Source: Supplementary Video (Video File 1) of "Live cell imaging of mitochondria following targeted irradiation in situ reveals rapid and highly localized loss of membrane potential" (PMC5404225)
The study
The authors use focused ion microbeams (carbon ions at SNAKE, Munich; protons at AIFIRA, Bordeaux) to irradiate chosen mitochondria in living cultured human cancer cells, and image them by epifluorescence to test how mitochondria respond.

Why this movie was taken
It is the live irradiation experiment at SNAKE, with imaging and irradiation performed simultaneously. An MCF7 breast cancer cell is stained with TMRE (shown in orange-yellow), a positively charged, membrane-permeable dye that accumulates in mitochondria according to their membrane potential. Software placed target points 0.5 µm apart over all brightly fluorescent mitochondria; the nucleus, which lacks TMRE signal, was not targeted. Each point received counted 55 MeV carbon ions, probably 80 per point, applied by a scanning beam. Single panel, 63x objective. The printed clock runs from 0 to 3 min 18 s over 100 frames, about 2 s apart. The irradiation start time is not printed; no scale bar is shown.

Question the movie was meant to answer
Does the TMRE signal change in intensity or distribution during targeted irradiation of the mitochondria, and if so where and when?

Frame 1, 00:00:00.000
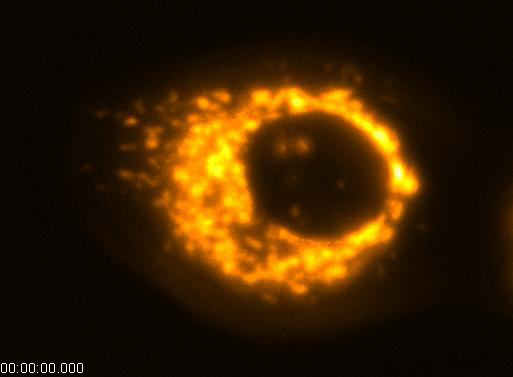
This MCF7 cell is keeping its mitochondria polarised. Their respiratory chains pump protons out across the inner membrane, leaving the matrix about 150 mV or more negative in typical cells, and the returning protons drive ATP synthase. That voltage also draws positively charged TMRE into the matrix, so dye retention reports potential: if the inner membrane becomes leaky or pumping fails, the dye should escape into the cytosol within seconds to minutes. The experiment asks whether dense carbon-ion tracks through the mitochondria can cause such a collapse, and whether it stays confined to the struck organelles.

At clock zero, TMRE is strongly concentrated in a crowded perinuclear population, thickest on one side of the nucleus and thinned to a narrow rim on the other, where the nucleus probably leaves little cytoplasm. A few separate, short or round mitochondria extend into the peripheral cytoplasm. The surrounding cytosol is only faintly stained and the nucleus is dark, as expected when polarised mitochondria hold the dye. Faint spots over the nucleus are probably mitochondria above or below it, out of focus. Brightness differs among mitochondria, but in epifluorescence this partly reflects stacking, so it cannot be read directly as voltage. No loss of potential is evident yet, and this frame serves as the baseline.

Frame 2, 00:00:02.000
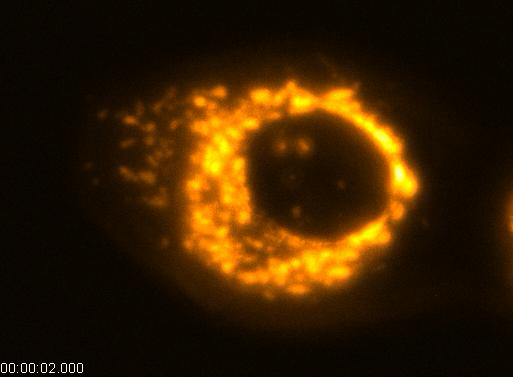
A band of mitochondria along the outer flank of the thick perinuclear population, on the side away from the nucleus, is no longer stained with TMRE, and what remains ends at an almost straight edge that cuts across the cluster. Neighbours closer to the nucleus and the perinuclear rim stay bright, so general bleaching is a poor explanation. Carbon-ion hits that collapsed the membrane potential are a likely cause, since a straight edge resembles the front of a scanning beam more than a cellular boundary.

The loss itself was not filmed, and it probably took longer than the printed 2 s. The peripheral mitochondria have rearranged and the cell margin has shifted, which implies an unrecorded interval between the two frames. The speed of this collapse therefore cannot be judged, and displacement of some mitochondria out of the band or out of focus is not excluded.

The cytosol beside the vanished band is no brighter than before. If the band did release its dye, that dye has already spread, been taken up elsewhere or left the cell. Separate peripheral mitochondria still hold stain, perhaps because they were too dim to be targeted, so the cell as a whole has not depolarised.

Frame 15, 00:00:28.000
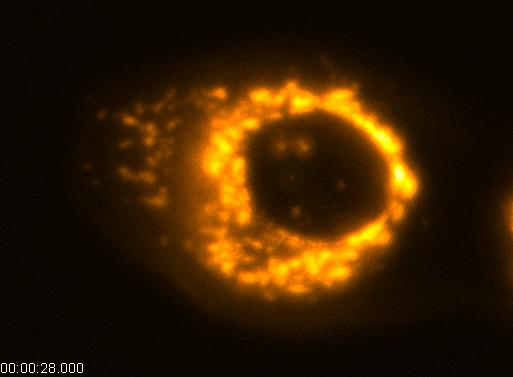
Mitochondria on the outer flank are losing their potential in sequence, and the loss is advancing toward the nucleus. The outer edge of the thick cluster barely changes until about 16 s. Individual mitochondria then go out, first near mid-flank and then above and below, with most of the loss between 20 and 28 s. Inner neighbours and the far perinuclear rim stay bright, so the collapse is still local. The roughly straight, stepwise advance fits the scanning beam reaching successive targets, although a damage signal passed between mitochondria, such as reactive oxygen, is not excluded.

A diffuse TMRE haze now fills the cytosol where these mitochondria lay. This supports dye release from depolarised matrices over destruction of the dye in place, and suggests that the plasma membrane is still retaining much of it, at least for now. Several peripheral mitochondria beyond the haze keep their stain, so they probably remain polarised; being close to collapsed neighbours has not been enough to depolarise them.

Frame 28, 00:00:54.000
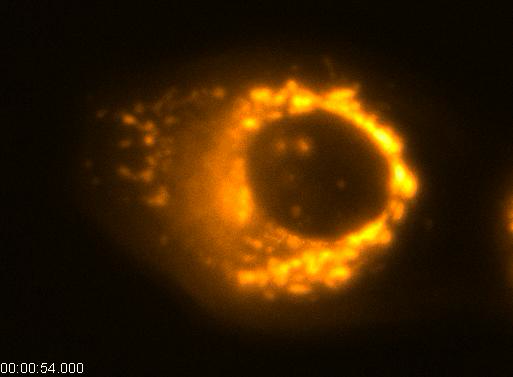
Mitochondria across the flank have now depolarised up to the nuclear edge, still in sequence. The lower flank group loses its TMRE between about 40 and 46 s, while the column against the nucleus holds on until 50 s and then dissolves into haze by 54 s. The surviving lower cluster still ends near the same straight front, and mitochondria farther around the nucleus stay bright. Loss ordered by position rather than by contact between organelles strengthens the scanning-beam explanation, with each collapse probably taking only a few seconds.

Several groups blur and brighten just before going dark, most clearly the juxtanuclear column at 50 s. TMRE self-quenches when concentrated, so its first leakage could briefly raise fluorescence; uptake of dye shed by neighbours is an alternative. Swelling may also blur their outlines, but epifluorescence cannot resolve that here.

The cytosolic haze is brighter and wider, consistent with released dye diffusing through the cytoplasm. Many peripheral mitochondria within or beyond it still hold their stain, so the damage remains selective.

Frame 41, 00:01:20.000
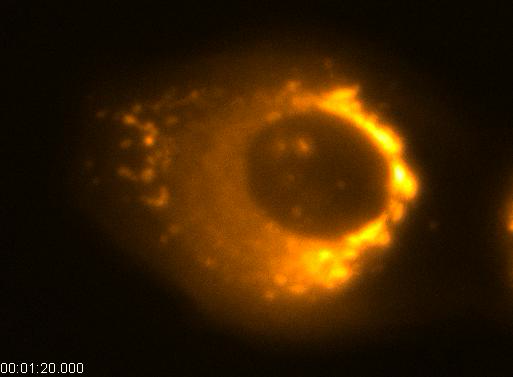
Mitochondria on both sides of the nucleus are now depolarising in parallel. Along the upper arc, the group nearest the emptied flank fades by about 68 s, and the next brightens at 72 s and has lost most of its TMRE by 80 s. In the lower cluster, the leading part flares at 68 s and dims by 72 s, then its neighbours flare at 76 s. Although the nucleus separates these arcs, their losses stay roughly aligned and alternate, as expected of a beam scanning across both. A signal relayed between mitochondria could travel both ways around the nucleus, but would less easily keep this alignment.

The repeated flare before loss fits brief dequenching during dye release, though uptake of neighbours' dye remains possible. Released TMRE is evening out through the cytosol, and the nuclear area brightens slightly, from dye entry or out-of-focus haze. The far rim, peripheral mitochondria and a few small stragglers behind the front still hold dye, so the cytoplasm as a whole has not become depolarising.

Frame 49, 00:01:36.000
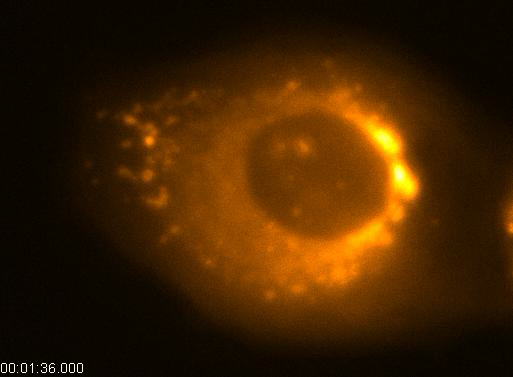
The far perinuclear mitochondria are now depolarising as the two fronts converge around the nucleus. At 84 s the outer lower cluster and the top of the upper arc flare together; both have dimmed by 86–88 s, which again puts losses on opposite sides of the nucleus in step. Below the nucleus, the next group flares at 88 s and fades by 90 s, and the juxtanuclear strip flares at 94 s and has dropped sharply by 96 s. Above it, the next stretch also flares at 94 s and loses its leading half by 96 s. Two bright groups remain at the far rim.

Each flare stays within organelles about to fail, while the far rim and peripheral mitochondria do not brighten noticeably. This favours dequenching during leakage over uptake of neighbours' dye, which should be less selective. In cultured neurons, an uncoupler likewise unquenches the related dye TMRM as it leaves mitochondria [PMC3587568].

Faint granular staining persists in the emptied lower cluster, perhaps from membrane-bound dye, residual potential or unhit mitochondria. Cytosolic TMRE now surrounds the nucleus more evenly, yet peripheral mitochondria bathed in it still hold their stain, so they probably remain polarised.

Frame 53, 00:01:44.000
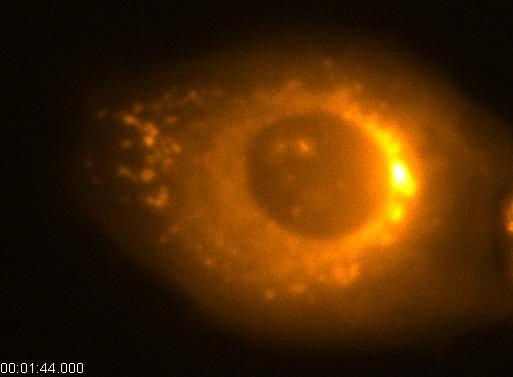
The last perinuclear mitochondria at the far rim are now leaking TMRE, so the collapse has almost encircled the nucleus. The upper rim group is still bright at 98 s, then loses its leading part by 100 s and shrinks to a thin, beaded remnant by 104 s. At the lower end, a small outer group flares at 100 s and fades by 102 s. The central group flares at 102 s and remains very bright at 104 s, as the small group just below it flares. The central mitochondria have therefore begun to change but have not yet emptied.

The outer group's flare skipped the mitochondria between it and the central group, which fits dequenching at struck targets better than a relay along the rim. For the last flare, dye shed by the central group could contribute.

A halo now spreads into the far-side cytoplasm, which had been dim until this release. On the opposite side, peripheral mitochondria still hold their dye, so they probably remain polarised.

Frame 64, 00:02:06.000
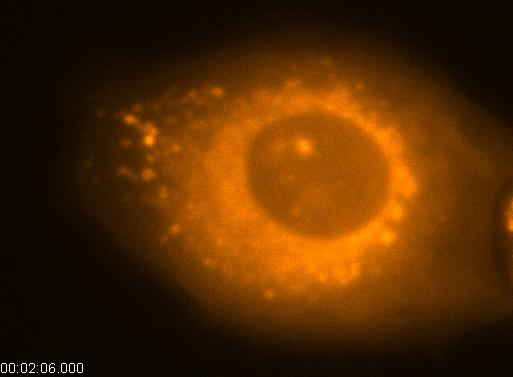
The central far-rim mitochondria produce the strongest flare of the movie at 106 s and then empty, so the collapse now encircles the nucleus. Their TMRE signal jumps above its level at 104 s, drops steeply by 108 s, loses most of its excess by 112 s and then fades slowly to 126 s. A jump followed by loss within one or two frames fits concentrated dye being dequenched and released as the inner membrane depolarises. The slow tail probably reflects membrane-bound or trapped dye draining, though some residual potential is possible.

Rounded beads stand out along this rim as the haze around them falls. One at the lower end belongs to the outer group that flared at 100 s; it is distinct again by 110 s, so that group kept or regained some dye. Swelling could explain the rounded shapes, but without resolved membranes it is only a guess.

Dye released by this flare floods the far-side cytoplasm, which peaks at about 108 s and then dims as TMRE becomes more even around the nucleus, as expected of diffusion. The cell still retains much of this dye, suggesting that its plasma membrane has not broadly failed.

Many peripheral mitochondria on the opposite side stay distinctly stained, although a few dim or shift. No new wave of loss enters them, so nearby collapse has not triggered cell-wide depolarisation so far.

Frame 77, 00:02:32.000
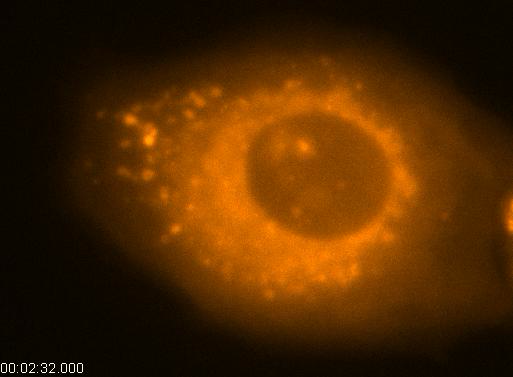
The depolarised mitochondria at the far rim are losing their remaining TMRE one by one, at different speeds. The lowest rounded bead fades only gradually, roughly with the surrounding haze. The bead just above it holds its stain while the haze falls, then drops within about 4 s, between 146 and 150 s. Draining of bound dye should not be so abrupt, so this mitochondrion may have kept or regained partial potential and failed late; movement out of focus could also do it. The largest rim group remains faintly visible.

No new front appears, which suggests that the main collapse is over. Dye over the nucleus and far-side cytoplasm falls, while the emptied flank keeps its haze, so cytosolic TMRE is still redistributing within a cell that retains it.

At the same time, a few mitochondria gain TMRE. Two at the upper edge of the emptied flank brighten steadily from about 130 s, and a spot within the emptied flank appears by about 138 s. At least two of these places held stained mitochondria that went dark as the front passed. They may be survivors or neighbours taking up released dye, or struck mitochondria regaining potential; movement into focus is also possible. Most peripheral mitochondria simply keep their stain, so lasting exposure to the same cytosol has not depolarised them.

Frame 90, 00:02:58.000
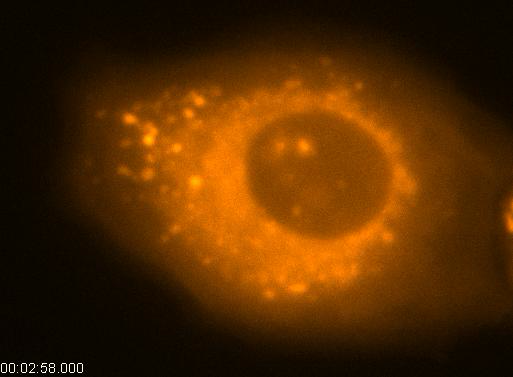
Individual mitochondria are now changing independently, some gaining TMRE while others lose it, with no advancing front. The one within the emptied flank, faint at 152 s, brightens in place and is among the brightest by 178 s, and the pair at the upper edge of the flank continue to gain. An elongated mitochondrion at the lower edge of the emptied cluster also strengthens. It keeps the place and shape it had before the front dimmed it, so it is probably the same organelle, either recovering some potential or, if never fully depolarised, reloading from the cytosol. Another mitochondrion between the flank and the upper group flickers: it was bright at 138 s, faint from about 144 to 154 s, and bright again from 160 s, as brief swings in potential or movement through focus could produce.

Meanwhile, two mitochondria lower in the peripheral population fade between about 164 and 170 s. They may be depolarising late or transiently, or moving out of focus. Accumulation of dye by polarised mitochondria explains the lasting gains most simply, but it does not tell survivors from recovered organelles.

The haze over the emptied flank brightens slightly, without a broad return of the mitochondrial pattern. Most struck mitochondria therefore apparently remain depolarised while the cell retains dye.

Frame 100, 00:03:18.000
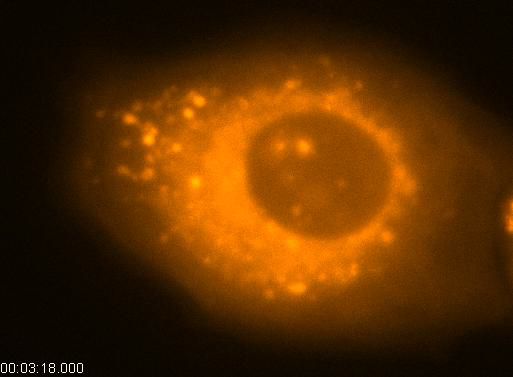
The cell ends the movie with two mitochondrial populations: a perinuclear one that has lost most of its potential, and a scattered peripheral one that is probably still polarised. The mitochondrion that brightened within the emptied flank is still bright 20 s later, and the elongated one at the lower edge of the emptied cluster keeps its gain. These are more than passing flares and fit continued uptake of TMRE, with recovery of a few struck mitochondria possible.

Other changes are isolated. One mitochondrion at the outer lower edge of the emptied flank, which had faded earlier, is bright again at 182–186 s and dark by 188 s, so it may be flickering in potential or moving through focus. A small spot just below the nucleus emerges by about 194 s and persists, through dye uptake or movement into focus.

The haze over the emptied flank brightens by roughly a tenth in these 20 s and the nuclear area also brightens, while the far-side cytoplasm and the neighbouring cell stay steady. The cell is therefore not losing its dye overall. The gain could come from more dye entering, from out-of-focus mitochondria partly refilling, or from the cell thickening there; only a sharp mitochondrial pattern would show recovery, and none returns broadly. Overall, TMRE loss followed an ordered sweep without becoming cell-wide, which supports damage confined largely to struck mitochondria, although the target positions are not shown.

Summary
Mitochondria hold TMRE in their matrix only while proton pumping keeps the inner membrane polarised. At 0 s this MCF7 cell had a bright perinuclear population and scattered peripheral mitochondria. In the next frame an outer band of the thick cluster was already dark, but peripheral mitochondria and the cell margin had shifted too, so an unrecorded interval probably separates these frames. Between about 16 and 54 s the filmed loss crossed the cluster to the nucleus, then advanced along both sides of the nucleus in step (64–98 s) and reached the far rim by 98–112 s. Each group failed within seconds, often after a brief flare, the strongest at 106 s, as expected if ion hits abruptly made inner membranes leaky. Released TMRE spread through the cytosol and much of it stayed in the cell, so the plasma membrane probably remained largely intact. One far-rim bead failed late, at 146–150 s. Many peripheral mitochondria kept their stain to 198 s. A few mitochondria in or beside the emptied zone gained TMRE from about 130 s, but the struck population showed no broad return of its pattern.

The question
Yes: TMRE changed in both intensity and distribution. It left the perinuclear mitochondria in an ordered sweep, from the outer flank (about 16–54 s, with an earlier unfilmed loss), around both sides of the nucleus (64–98 s), to the far rim (98–112 s), and became diffuse cytosolic signal. Over the stretch where the arcs begin, mitochondria at the same distance along the sweep failed within about 4 s of each other above and below the nucleus, and mostly within about 10 s farther on, which fits one straight front better than a signal relayed between organelles. Peripheral mitochondria, and the stained edge of a neighbouring cell, stayed bright, which argues against general bleaching. The movie answers where, and when for the filmed part, clearly. It answers only partly whether loss matches individual hits, because target positions and beam timing are not shown, there is no unirradiated recording, and targeting in this facility's live-cell setup scatters by about 0.7–0.8 µm [PMC4341815], more than the spacing of the points. It does not show the molecular mechanism.

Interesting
1. Mitochondria often flared just before emptying (50, 68, 84, 88, 94, 102–106 s). This probably reflects dequenching of concentrated TMRE, as seen for TMRM released by an uncoupler in neurons [PMC3587568], though dye uptake from neighbours could contribute. Moderately sure; repeat at non-quenching dye concentrations with faster imaging.

2. A few mitochondria in or beside the emptied zone gained lasting TMRE from about 130 s, some where stained mitochondria had gone dark; one elongated organelle regained signal in its original place and shape. They may be survivors taking up released dye, or struck mitochondria recovering potential; focus changes are possible. The emptied flank's haze also rose by about a fifth from 152 to 198 s. Moderately sure of the gains, less of their cause. Z-stacks with a potential-independent mitochondrial marker, then an uncoupler such as FCCP, would test this.

3. One far-rim bead held its stain about 40 s after its neighbours' main loss, then lost it within about 4 s. It may have been partly damaged, later opening permeability pores, or separate from the struck network. Low confidence. Vary ions per point, add cyclosporin A to inhibit pore opening, and use a matrix-targeted fluorescent protein to follow swelling and continuity.

